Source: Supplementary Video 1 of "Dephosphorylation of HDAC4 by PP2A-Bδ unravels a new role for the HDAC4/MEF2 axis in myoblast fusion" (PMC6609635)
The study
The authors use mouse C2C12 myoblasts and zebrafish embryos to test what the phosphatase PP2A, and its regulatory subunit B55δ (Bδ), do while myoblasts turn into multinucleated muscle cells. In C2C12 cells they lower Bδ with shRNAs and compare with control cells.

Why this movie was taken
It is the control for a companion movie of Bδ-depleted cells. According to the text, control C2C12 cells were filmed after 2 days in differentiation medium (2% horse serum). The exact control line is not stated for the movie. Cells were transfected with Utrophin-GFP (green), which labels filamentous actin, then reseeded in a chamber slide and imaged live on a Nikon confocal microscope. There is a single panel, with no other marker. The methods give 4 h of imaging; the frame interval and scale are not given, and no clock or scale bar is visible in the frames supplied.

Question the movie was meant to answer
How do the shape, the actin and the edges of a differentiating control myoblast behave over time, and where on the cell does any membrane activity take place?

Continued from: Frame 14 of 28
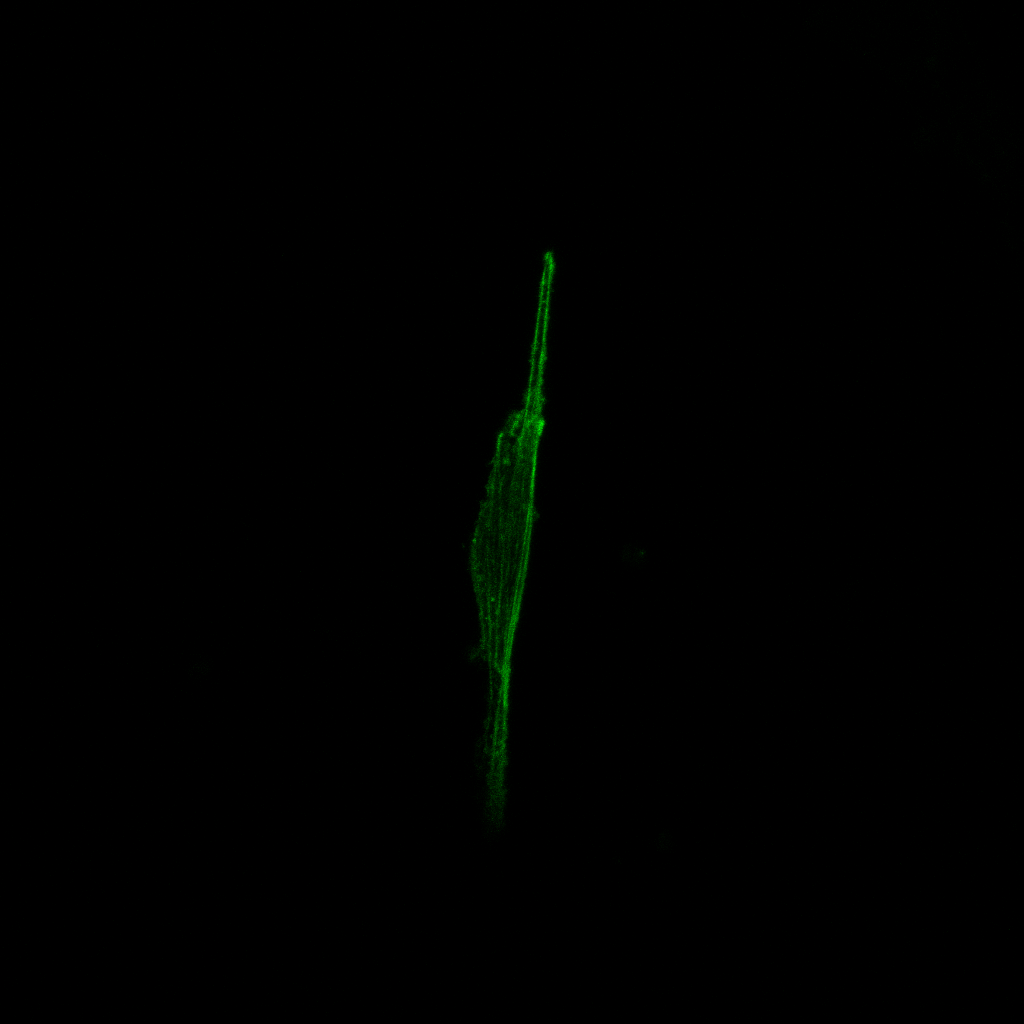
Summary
This C2C12 myoblast, filmed in differentiation medium, holds a spindle shape with stable, bundled F-actin while its edges keep turning over. Times are frame numbers. The record stops during frame 15, where only the far end was scanned, and the rest of the file is blank. Frame 14 is near 2 h if the planned 28 frames span 4 h, but later if the recorded part alone lasted 4 h.

In frames 1–7, long internal bundles and marginal cables, probably contractile, span a wide body and one narrow arm, and the cell shortens by about 3%. Utrophin-GFP-rich lobes change shape on the arm and broad flank. From frame 7 to 13 the opposite end advances behind a diffuse fringe and the cell lengthens by about 12%; a cable margin extends into that territory by frame 11. The arm meanwhile narrows by about a quarter between frames 1 and 14 and slides toward the body, carrying its two lobes with it, while the labelled area stays nearly constant. By frame 14 lengthening has stalled, leaving the cell about a tenth longer than in frame 1 and more evenly two-armed. The shoulder, where arm meets body, protrudes, collapses and re-protrudes.

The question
The movie answers partly. This control myoblast stays elongated and keeps its bundles while extending one end and drawing in the other. Its membrane activity is not confined to the tips: lobes ride along the arm (frames 1–13), the shoulder cycles (frames 3–14), and the broad flank puts out a dim protrusion twice at one site (frames 4–6 and 14). The main cable margin along the body stays mostly smooth. Only the advancing end makes sustained headway.

Ruffling fits the dim veils best. The arm lobes outlast the roughly one-minute cycle of a bleb [PMC4632591], but Utrophin-GFP alone cannot exclude repeated blebbing, and utrophin probes show lamellipodia poorly [PMC10976963]. One cell without a membrane marker, scale or contacting labelled neighbour cannot define normal behaviour, show fusion or reveal what Bδ does. The companion shows a single broader cell with ruffled ends, and one cell per condition is no measure of an effect.

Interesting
Protrusion recurs at fixed flank sites, most at the concave shoulder. The recurrence is well supported; its cause is not. Concave regions favour blebs in *Dictyostelium* [PMC5532237], so geometry does not settle the mechanism. Imaging Arp2/3 and a membrane marker, with CK-666, would separate ruffles from blebs; micropatterned corners would test geometry. In differentiating myogenic cells, ruffles and lamellipodia contain presumptive fusion sites [PMC3846853], so such lateral sites could matter for contact with neighbours.

The arm lobes travel with the arm, so they probably belong to its cortex or cables and do not mark spots on the substrate. They flatten only in frames 12–14, after most of the lengthening, which weakens a simple link in which stretch suppresses ruffling. A membrane-tension probe such as Flipper-TR during imposed stretch, with z-stacks for focus, would test this.

Diffuse F-actin leads the advancing end and bundles follow, producing the second process. The terminal spot of frame 11 moves with the edge, whereas the V where bundles converge (frames 8–14) stays fixed to the substrate and is the better candidate anchor. Confidence is moderate for the order and low for adhesions. Paxillin imaging with Utrophin-GFP, plus myosin II inhibition, would test whether adhesions hold the V while the arm is pulled in.

